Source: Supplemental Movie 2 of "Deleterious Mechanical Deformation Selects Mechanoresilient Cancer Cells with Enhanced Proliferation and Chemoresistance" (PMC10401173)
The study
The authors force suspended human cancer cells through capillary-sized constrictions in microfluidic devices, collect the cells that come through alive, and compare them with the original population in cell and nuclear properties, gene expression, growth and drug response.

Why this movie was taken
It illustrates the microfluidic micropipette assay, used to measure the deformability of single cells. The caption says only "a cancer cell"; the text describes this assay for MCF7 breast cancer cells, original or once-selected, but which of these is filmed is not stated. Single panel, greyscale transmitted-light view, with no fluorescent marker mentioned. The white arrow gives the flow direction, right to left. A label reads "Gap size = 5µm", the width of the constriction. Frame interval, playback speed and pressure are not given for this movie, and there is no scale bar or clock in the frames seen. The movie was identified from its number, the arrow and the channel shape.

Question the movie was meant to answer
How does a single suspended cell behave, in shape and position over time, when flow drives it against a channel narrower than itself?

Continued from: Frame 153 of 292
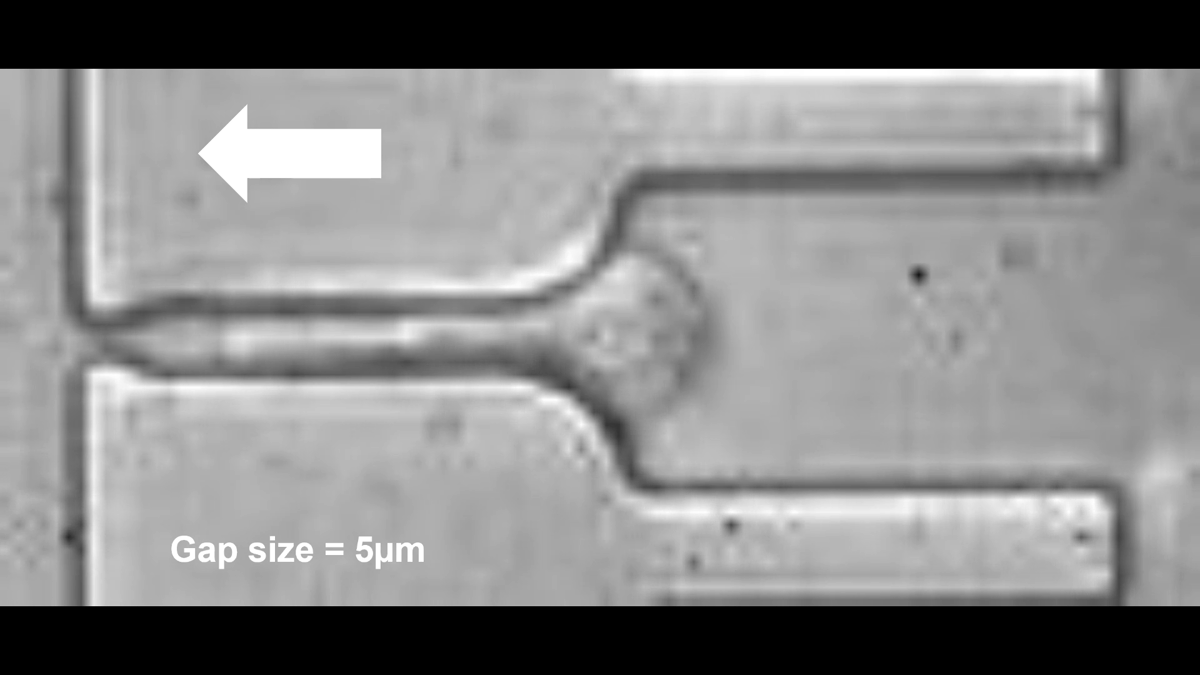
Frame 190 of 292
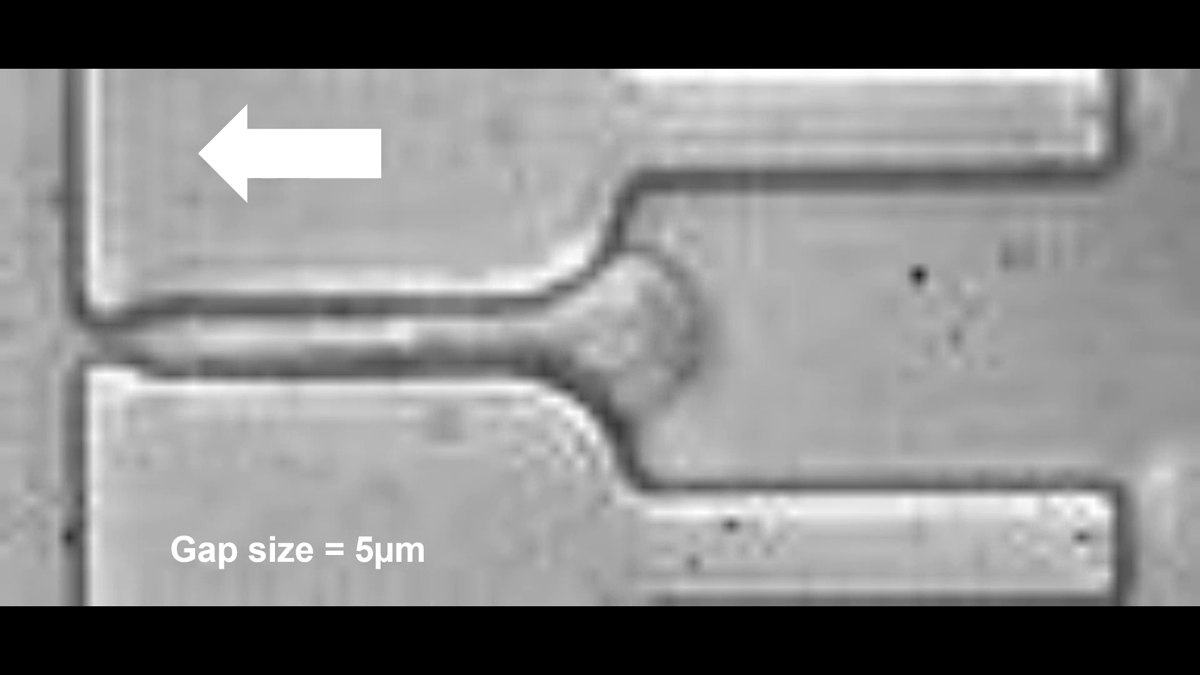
The cell's front creeps on while the rest nearly pauses. Its tip gains about two-thirds of a channel width over 37 frame intervals, slightly slower than before. It now fills most of the straight channel but stops short of the taper leading to the exit neck.

The rounded rear advances by less than a tenth of a channel width, and the border behind the bright segment moves only slightly. With so little leaving the wide body, the front is lengthening faster than the interior follows. Probably soft cytoplasm or membrane slack is flowing into a thin leading part, past a slower region where a nucleus or dense keratin could be held at the throat. A faint front is hard to separate from the walls, however, so the amount of material in it is uncertain, and the border may be partly optical. No nuclear outline decides this.

A weaker drive could also explain a pausing body, but would not by itself explain why the front goes on. The rear remains smooth and unblebbed, so the cortex still appears to hold the membrane.

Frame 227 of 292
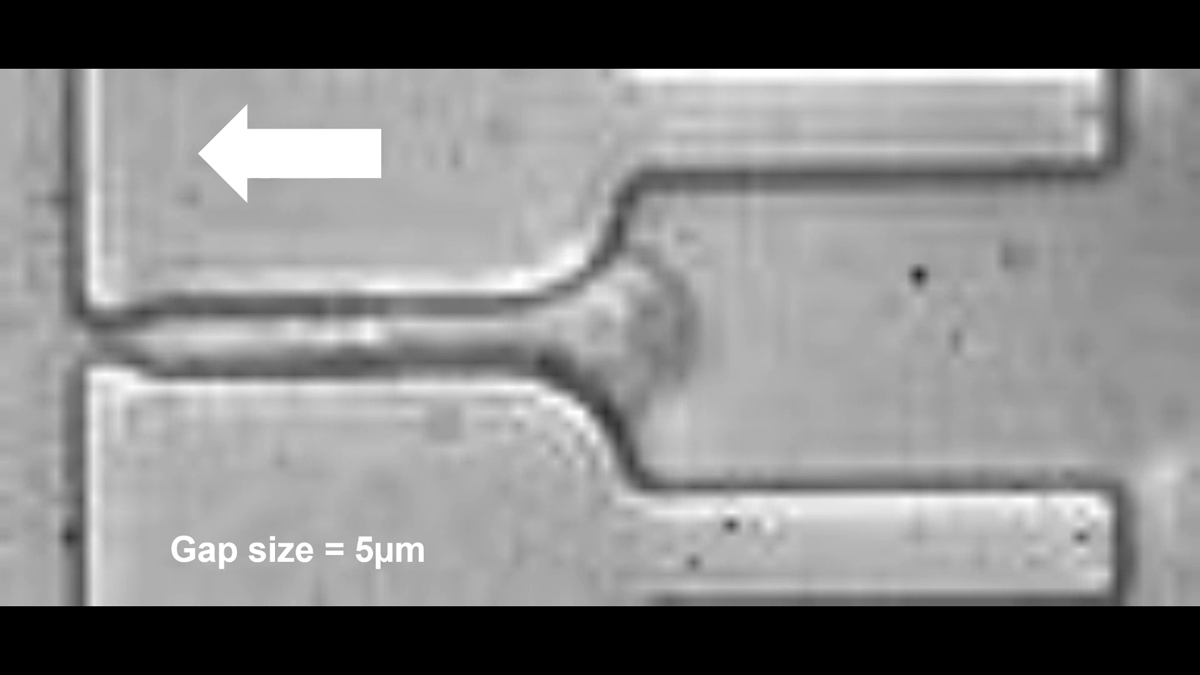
The cell has not stalled but picks up again: after its near-pause the rounded rear advances by about a quarter of a channel width over 37 frame intervals, mostly after frame 200. The tip gains about 0.8 of a channel width and enters the taper before the exit neck at roughly frame 215–220. No cell material appears beyond the neck.

Inside the cell, the border behind the bright segment shifts downstream by about as much as the tip, again mostly after frame 195, and bright granules appear there. Rear, contents and tip now move together, so this is bulk flow of the cell and not rearrangement within a fixed outline. The earlier pause was therefore temporary. A cortex or keratin network that yields gradually, or a nucleus starting to deform through the throat, could restore the flow; a stronger drive could do the same. No nuclear outline separates these.

A darker crescent inside the rear edge comes and goes, so it cannot mark the nucleus. The rear remains unblebbed, suggesting that cortex and membrane stay coupled under this sustained load.

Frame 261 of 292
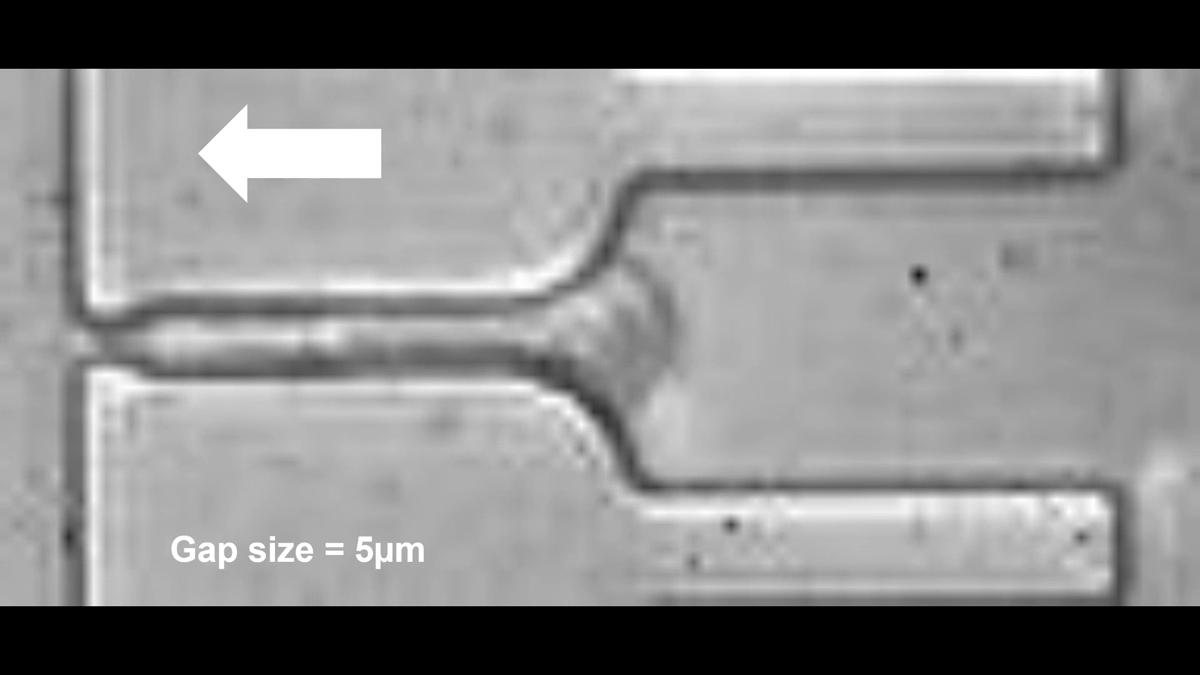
The cell is still feeding its body into the channel. Over 34 frame intervals the rear edge advances by roughly a third of a channel width, at a fairly steady pace. The granules and the border behind the bright segment move downstream by about 0.7 of a channel width, two-thirds of it after frame 250, so the contents are beginning to speed up.

A small retreat of the wide body can supply about that much movement in the narrow channel, so the internal motion is probably real bulk flow of the cell's contents rather than changing refraction. The displaced volume most likely goes into the taper and the neck, where the appearance begins to change from about frame 245. No cell material is clearly seen beyond the neck. Cortex and keratin are therefore probably still yielding under load.

The lower rear edge looks straighter, but it lies against the fixed bright patch beside the funnel wall, so its shape there is hard to read. No bleb appears, and the nucleus remains unresolved.

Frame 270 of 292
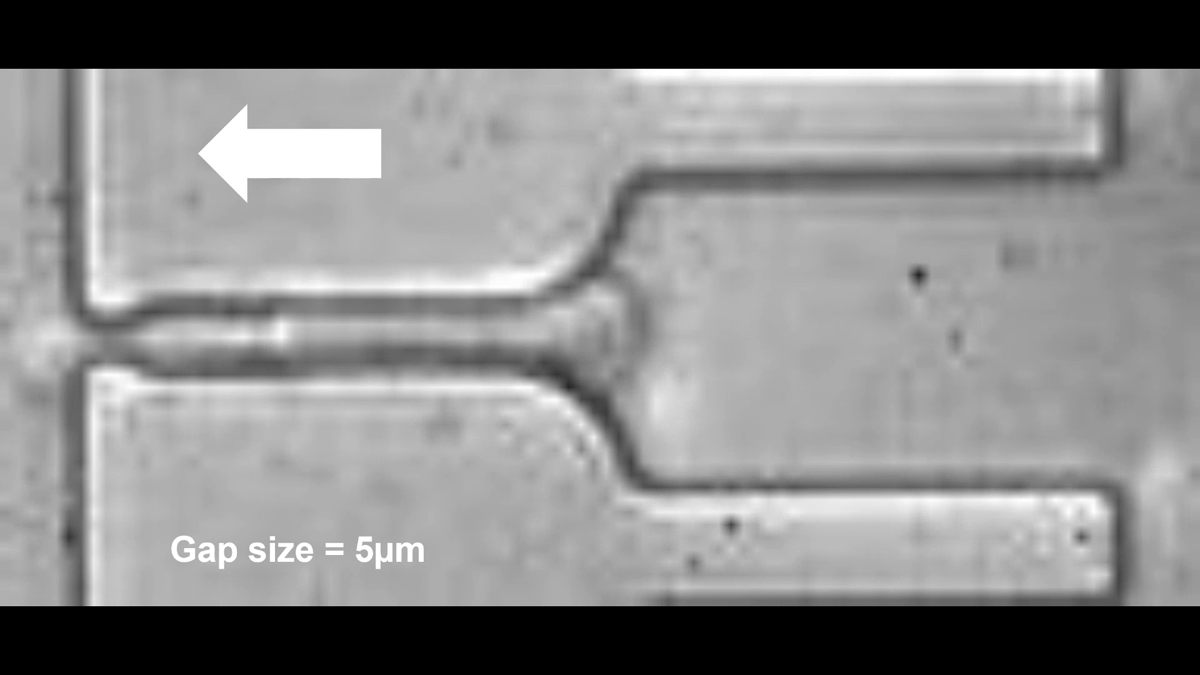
The cell has switched from slow creep to accelerating entry and is probably starting to come out of the exit neck. Over nine frame intervals its rear edge advances by about half a channel width, more than in the previous 34, and the border behind the bright segment moves by about one channel width, mostly after frame 265. A faint bright patch appears at the mouth of the neck at about frames 262–264 and spreads outward from frame 266. It is probably the leading tip, although its blurred outline cannot exclude a bleb.

Emergence thus begins just before the rear speeds up most. As a tip emerges and widens, its curvature falls, so cortical tension opposes the drive less. The shrinking body also leaves less cortex and cytoplasm to reshape at the throat; in liquid-drop models of aspirated T cells, resistance falls as the body's radius approaches that of the pipette [PMC10225623]. Either could speed entry, as could a stiff nucleus yielding at the throat, but no nucleus is resolved; higher driving pressure is another possibility.

The rear remains unblebbed, suggesting an intact cortex there.

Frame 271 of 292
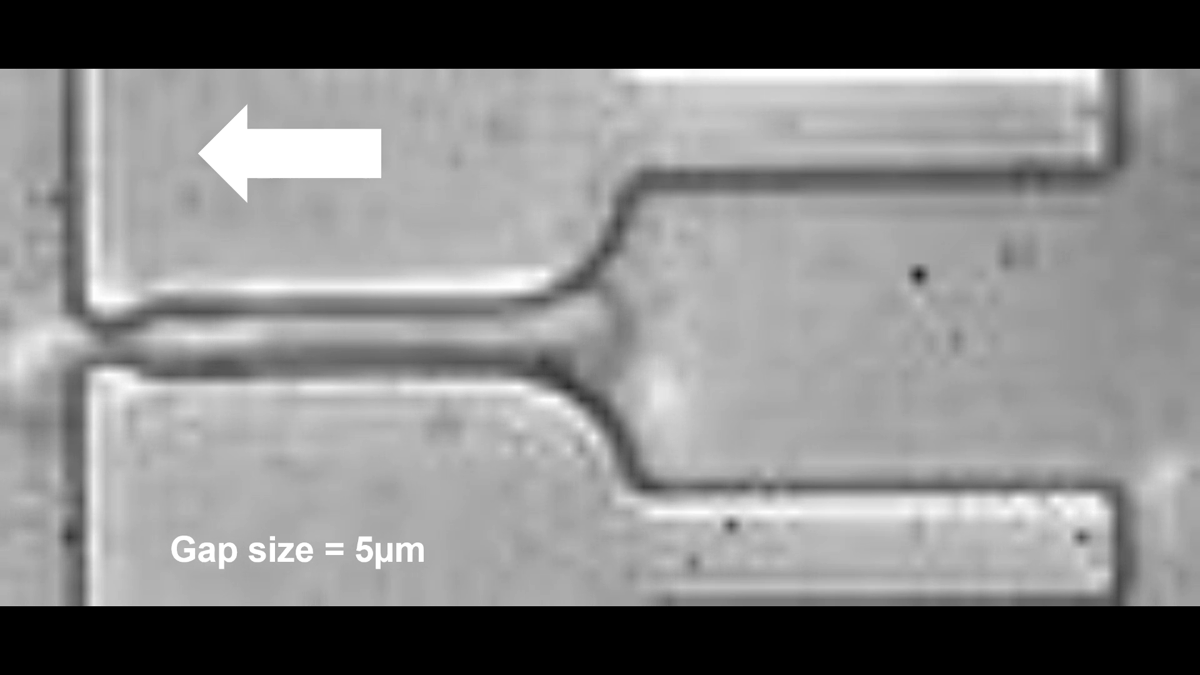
The cell's exit is accelerating: in one frame interval its rear edge advances by roughly 0.4 of a channel width, nearly as much as over the previous nine, while the patch beyond the neck enlarges and gains a brighter, curved outer margin. Volume leaving the rear as material spreads downstream supports the reading that the leading tip is emerging. A bleb at the front remains possible, because cytoplasm can also fill one. Video compression may have held back some earlier motion, exaggerating this single step.

The sharp border behind the bright segment has blurred, and its apparent end has shifted toward the neck, consistent with contents being carried forward. With little body left in the funnel, less cortex and keratin network must be reshaped at the throat, and the widening tip probably opposes the drive less. The nucleus must be somewhere in this elongated cell, but it remains unresolved, so its release cannot be credited for the speed-up. The rear cap is small, without a visible bleb.

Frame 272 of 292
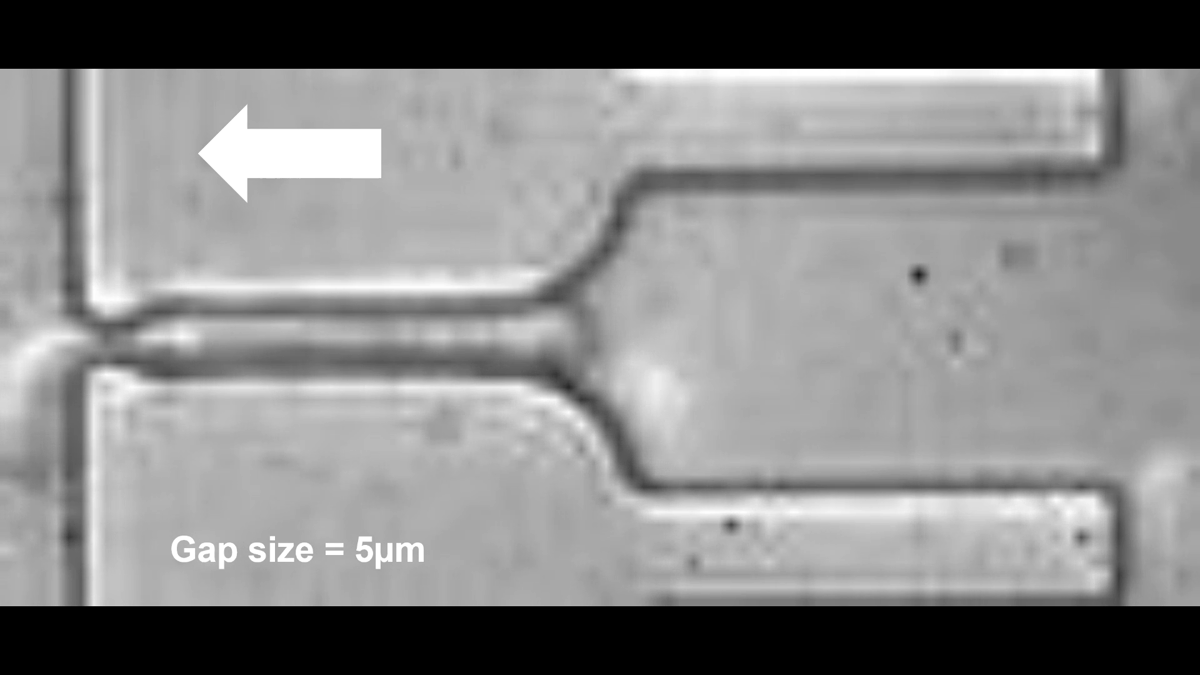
The cell is now in rapid release: its rear edge moves forward by about 0.7 of a channel width in one frame interval, against roughly 0.4 in the one before, so the speed-up continues. The rear cap has narrowed to less than twice the channel's width at the throat, so little cortex or keratin network is left to be reshaped there.

Beyond the neck, the curved bright margin broadens and a greyer area appears behind it, as expected if the leading part is re-expanding as contents pour through. Such a margin growing along with the rear's retreat favours bulk exit over a small local bleb, though the blur and frame edge hide its full outline. As the tip widens, its falling curvature probably lowers the opposing pressure, which could help exit along.

Inside the channel, the border behind the bright segment is distinct again and has rushed about one channel width toward the neck, with granular, greyer contents filling the channel behind it. Denser material, perhaps including the nucleus, is therefore sweeping downstream with the body, although no nuclear outline appears. The rear shows no bleb.

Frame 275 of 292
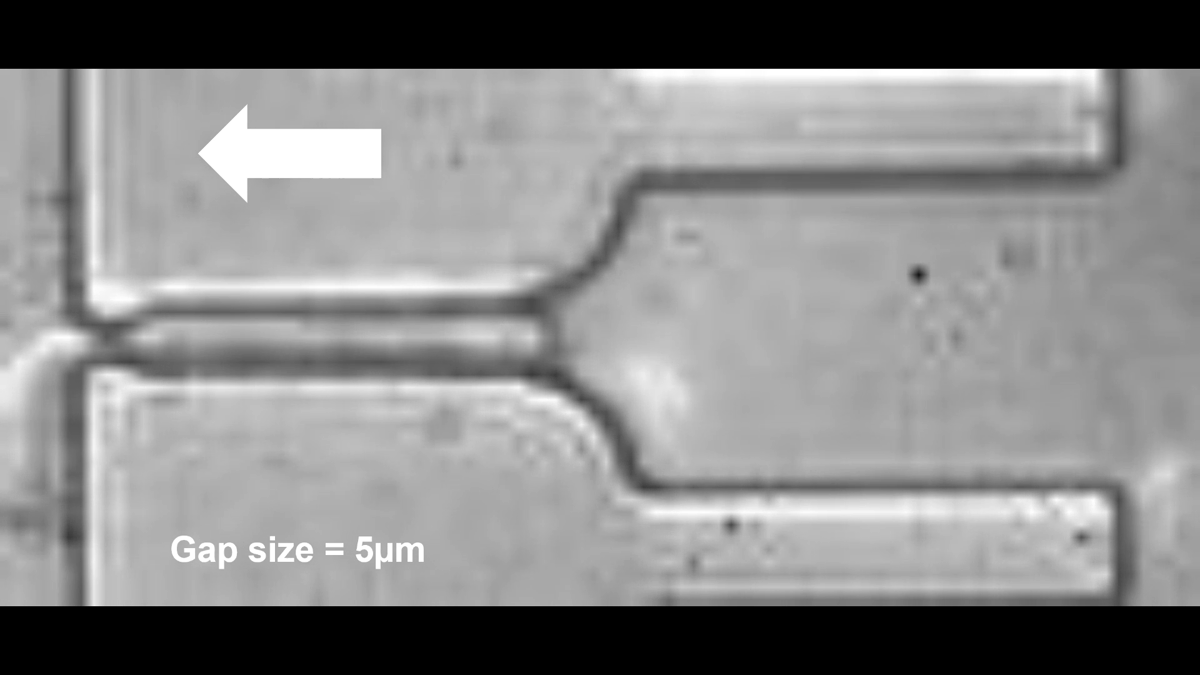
The cell has pulled almost all of its body out of the funnel and now lies mainly in the channel and beyond the neck, but its release has slowed. Its rear edge advances by about 0.7–0.8 of a channel width over three frame intervals, most in the first, against roughly 0.7 in the single interval before.

As the rear narrows to about channel width, each step forward carries less volume, so bulk transfer has fallen even more than the speed. The border behind the bright segment reaches the taper at about frame 273 and stops there, just as the rear slows. Denser contents arriving at the tight exit neck could therefore be the new obstacle, with wall friction along the channel adding to it. A nucleus at the neck would fit this, but none is resolved, so the match is only in timing.

Beyond the neck, the lobe's curved margin spreads along the exit wall and its darker lower border moves outward, also mostly in the first interval. This matched timing strengthens the case for bulk exit over a local bleb. The rear looks intact and unblebbed.

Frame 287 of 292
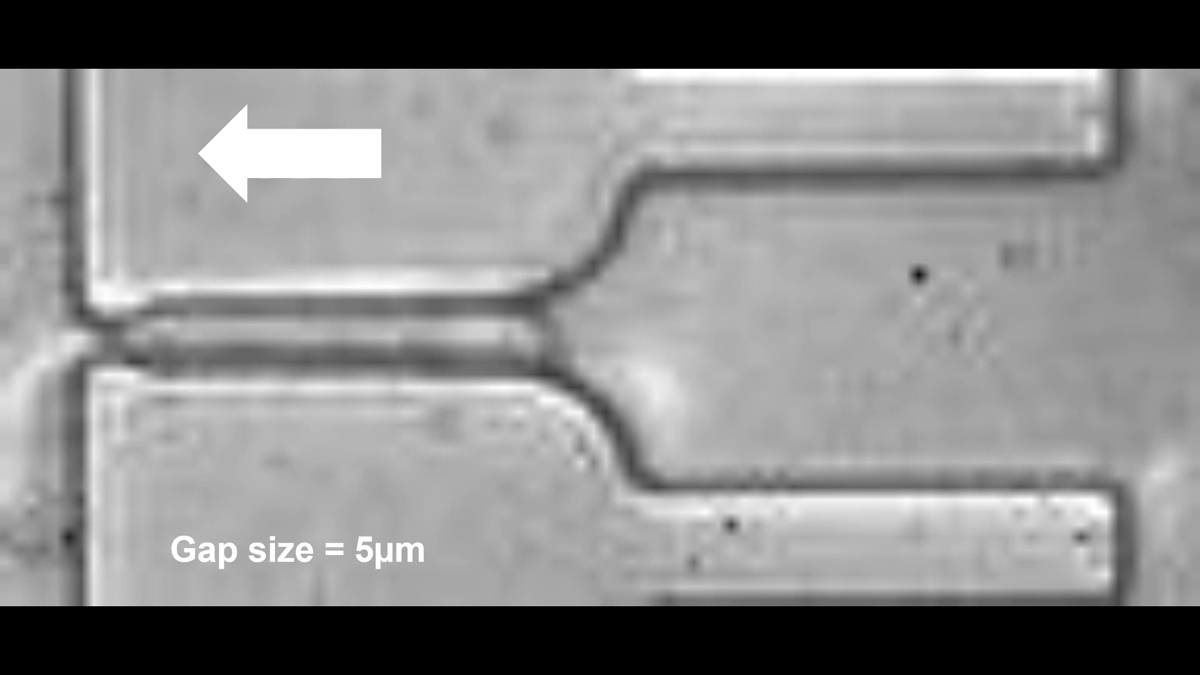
The cell's release has come to a near-standstill. Its rear end settles at the throat within the first two or three frame intervals, after an advance of no more than a quarter of a channel width, and then only flickers. Features inside the channel also hold their place. Since the channel still looks filled from throat to taper, a large part of the cell remains confined there.

Beyond the neck, the lobe's darker lower border moves along the exit wall until about frame 277 and then leaves the field, so the lobe's full size and any later spreading cannot be judged. Faint granular contrast appears where that border passed, but a dark speck at the wall there was present before the cell came, so it is not cell content.

Rear, contents and visible front stopping together suggests that the exit neck and wall friction now balance the drive. A nucleus or other dense contents held at the neck could do this, but none is resolved, and a weaker drive would look the same. The cell still spans the neck, so passage is incomplete, and neither rupture nor recovery of a round shape is visible.

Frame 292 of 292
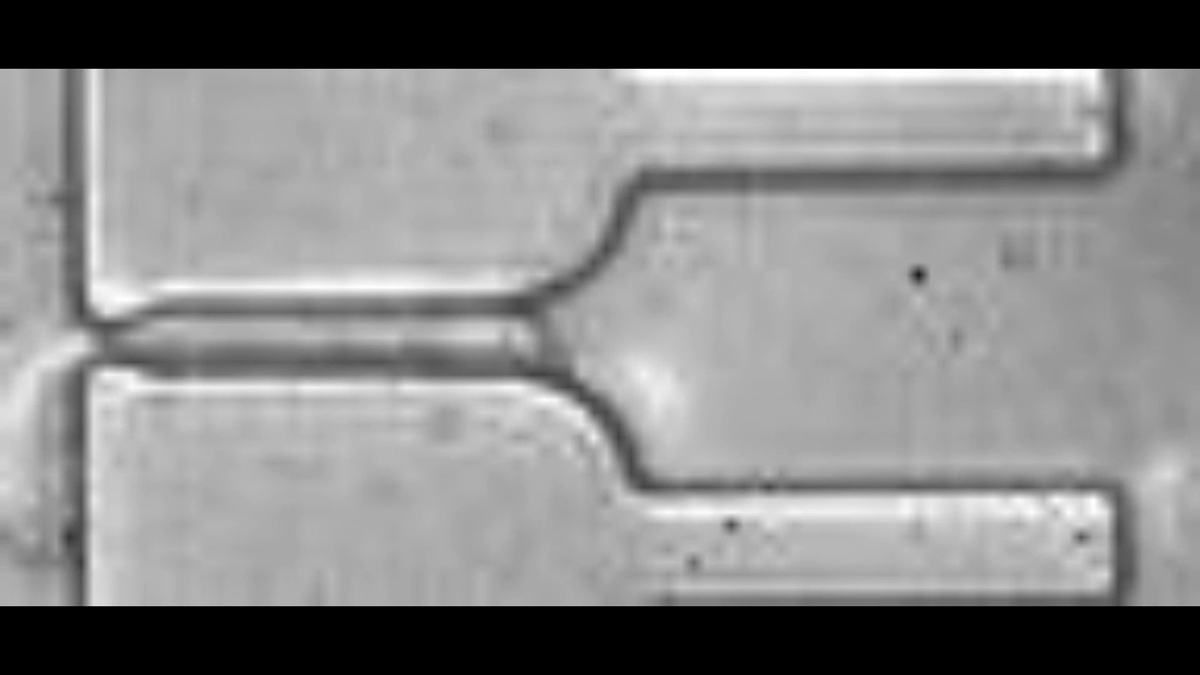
The cell shows no measurable further exit over these last five frame intervals. The lobe beyond the neck keeps its curved margin, and the rear end at the throat shifts no more than it flickers. The channel still looks filled along its whole straight length, about eight channel widths, so the cell remains stretched from throat to neck with an unmeasured part outside the field. A cell held by the tight neck and wall friction would look like this, but so few frames cannot separate a stall from very slow creep.

Across the whole movie, the cell seats quickly in the funnel, creeps in ever more slowly until its body nearly pauses around frames 153–200, then moves again and speeds up. It releases abruptly as its body runs out, and stops at the neck. That sequence fits a viscoelastic body, with cortex, keratin and cytoplasm probably sharing the resistance; the nucleus was never resolved. The movie ends before complete exit, recovery of a round shape or survival can be judged.

